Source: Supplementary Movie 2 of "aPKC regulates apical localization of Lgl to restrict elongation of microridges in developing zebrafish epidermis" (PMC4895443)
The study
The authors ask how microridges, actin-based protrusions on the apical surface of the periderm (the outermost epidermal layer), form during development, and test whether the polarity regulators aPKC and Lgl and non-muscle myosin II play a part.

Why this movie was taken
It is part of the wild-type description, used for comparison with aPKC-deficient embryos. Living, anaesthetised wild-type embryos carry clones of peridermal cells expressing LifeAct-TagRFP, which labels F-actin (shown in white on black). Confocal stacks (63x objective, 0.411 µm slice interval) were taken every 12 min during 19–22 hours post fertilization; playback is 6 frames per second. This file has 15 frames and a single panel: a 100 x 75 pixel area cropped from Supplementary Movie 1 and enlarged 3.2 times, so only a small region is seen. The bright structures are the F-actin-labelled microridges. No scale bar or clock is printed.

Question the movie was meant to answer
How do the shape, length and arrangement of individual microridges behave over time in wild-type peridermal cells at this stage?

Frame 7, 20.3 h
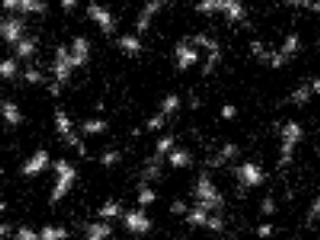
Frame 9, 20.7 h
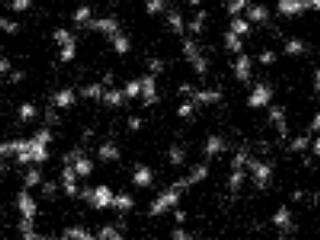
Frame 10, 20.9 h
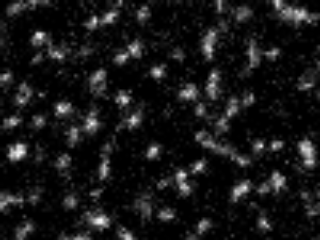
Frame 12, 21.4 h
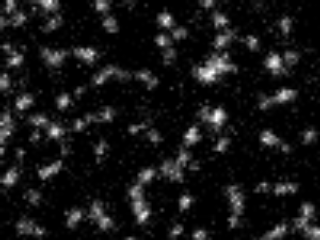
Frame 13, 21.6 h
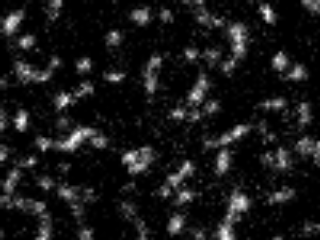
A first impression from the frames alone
Extended or lobed actin assemblies repeatedly give way to a single compact focus at the same place. Seen: a focus with a broken arc becomes one bright round focus. A broad T-shaped assembly at the left edge, not described in the notes, is followed by one compact bright focus within its former footprint. A lobed cluster becomes a round focus at 22.0 h. Inference: local inward contraction, or loss of outer filaments around a surviving core, could both do this. Known from other work: myosin-based cortical contraction contributes to coalescence of actin pegs in periderm. No contraction or myosin is visible here, and the reverse change, from compact to extended, also seems to occur.

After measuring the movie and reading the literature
Actin patches becoming dots: no more than chance
In one embryonic fish skin cell, spread-out actin patches were followed by a single bright dot in the same place in 6 of 57 cases, no more often than shuffled frames give, and only one of the three reported examples keeps its actin as it shrinks.

What is untested comes first. This movie has no myosin channel, and its 12-min interval prevents tracking, so neither inward contraction nor the identity of any object can be shown.

The periderm at this stage carries actin pegs and short ridges. The reader's three sites look broadly as described, but only one of three keeps its actin while shrinking. At site A the focus already exists and grows while the arc beside it is mostly lost. At site B, which the image edge cuts, 62% of signal goes with 68% of area. Site C shrinks by 25%, loses 7% of disc signal and peaks brighter.

Is the change recurrent? An extended object was followed by a compact focus in its footprint in 6 of 57 cases; shuffling frame order gives 10.8 on average (95% 5-17). Two other thresholds give 19 of 88 against 18.2 and 4 of 33 against 4.8. The parent cell, not independent, shows no forward excess either. A moderate excess could be missed with these numbers. The reverse order is favoured at one threshold of three (P 0.042), which I treat as unresolved.

The 30 s wild-type movie cuts both ways. It shows that the test can detect succession, and that this succession is above chance even at 12 min (67 of 255 against 0.14), so same-place change is real in that cell. Reverse succession is also above chance (60 of 267), and intervals for the difference span zero but are wide. Of 21 distinct tracks losing over 35% of area in 3 min, none became brighter at its peak, and median integrated signal fell to 0.39. One smaller shrinkage, of 28%, did brighten and kept its signal. In another example a ridge fades and a focus then brightens at its former end. An apkc morphant movie gave rates at chance.

I viewed Figs 1, 4, 7 and Supplementary Fig. 5 of the source paper and read the supplement text. It describes wild-type structures at 21 hpf as punctae that do not elongate; I found no compaction event. The nearest paper opened describes pegs coalescing into ridges and dynamic short ridges, the opposite direction, but fits turnover.

I conclude, for this one cell, that 'repeated compaction' is a selection from ordinary turnover seen at too long an interval (about 75%). That fading and re-brightening caused these particular sites is inference. Contraction at site C remains possible. Nothing new is established.

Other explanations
1. Inward contraction with actin kept. Needs tracked inward motion and myosin: neither can be run. For: site C (1 of 3); 4 windows at 3 min and 6 (one track) at 6 min in Movie 10 with smaller area and higher peak, one of which (frame 22, 3 min) kept all its signal by object measure, ratio 1.12 from a starting area of 369 px. That one is missing from the >35% shrink counts because its area fell only 28%. Against: sites A and B, no forward excess, 0/21 tracks. About 8% as the general account; about 25% for site C.
2. Loss of outer filaments around a surviving core. For: A (focus pre-exists, arc lost), B (signal falls with area). Against: identity untested across 12 min; A's focus also grows. About 35% for A or B; a form of turnover, so it overlaps the best explanation.
3. Drift, focus or framing. Outlines move slowly in Movie 1, means 19.6-24.6; frame 3 is dimmest but is not one of the sites. B is cut by the edge. About 10% as main cause.
4. Saturation, bleaching, duplicate frames: at most 0.023% of pixels at 250 or above, no mean decay, no near-identical consecutive frames. Under 3%.
5. Bias toward extension. For: crop P 0.042 at 1 of 3 thresholds; Fisher 0.052 crop, 0.035 whole cell, overlapping data. Against: not in 2 of 3 thresholds nor resolved in Movie 10. About 10%.

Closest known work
Nearest opened: PMC7535935 (passages). It says microridges form by coalescence of pegs, crediting van Loon 2020 for cortical myosin contraction, and that nascent short ridges are dynamic. Same: periderm, 19 hpf, actin pegs. Differs: pegs join into ridges; the claim is an extended assembly becoming one focus.
PMC4309568 (opened, passages): ridges shorten to sparse foci before division. Same: ridge to dots. Differs: cell-wide, tied to cytokinesis; no division is seen in frames viewed of Movie 1.
PMC10238495 (opened, passages): moving bright actin clusters, merging and splitting. Differs: 48 hpf, longer ridges.
PMC6704121 (opened, passages): actin punctae with Arp2/3 precede ridges. Differs: fixed stages.
van Loon 2020: not found, id guess unavailable, known only through PMC7535935.
Left as new: nothing established; at most one site (C) of modest compaction, cause unknown.

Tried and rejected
Whole-cell drift-corrected test in Movie 1: no forward excess. Movie 6: too few objects at either threshold. First Movie 12 test was invalid (peak rule excluded all foci); rerun at a relaxed rule gave rates at chance. First shrink count, 57 windows, was not independent; replaced by 21 distinct tracks. The claim of perfect forward-reverse symmetry in Movie 10 was dropped: intervals are wide, and the stricter cut gives 0.16 forward, 0.26 reverse at 4 min, then 0.26 and 0.20 at 12 min. Tracking single objects in the main movie was not attempted, because correlation is too low.

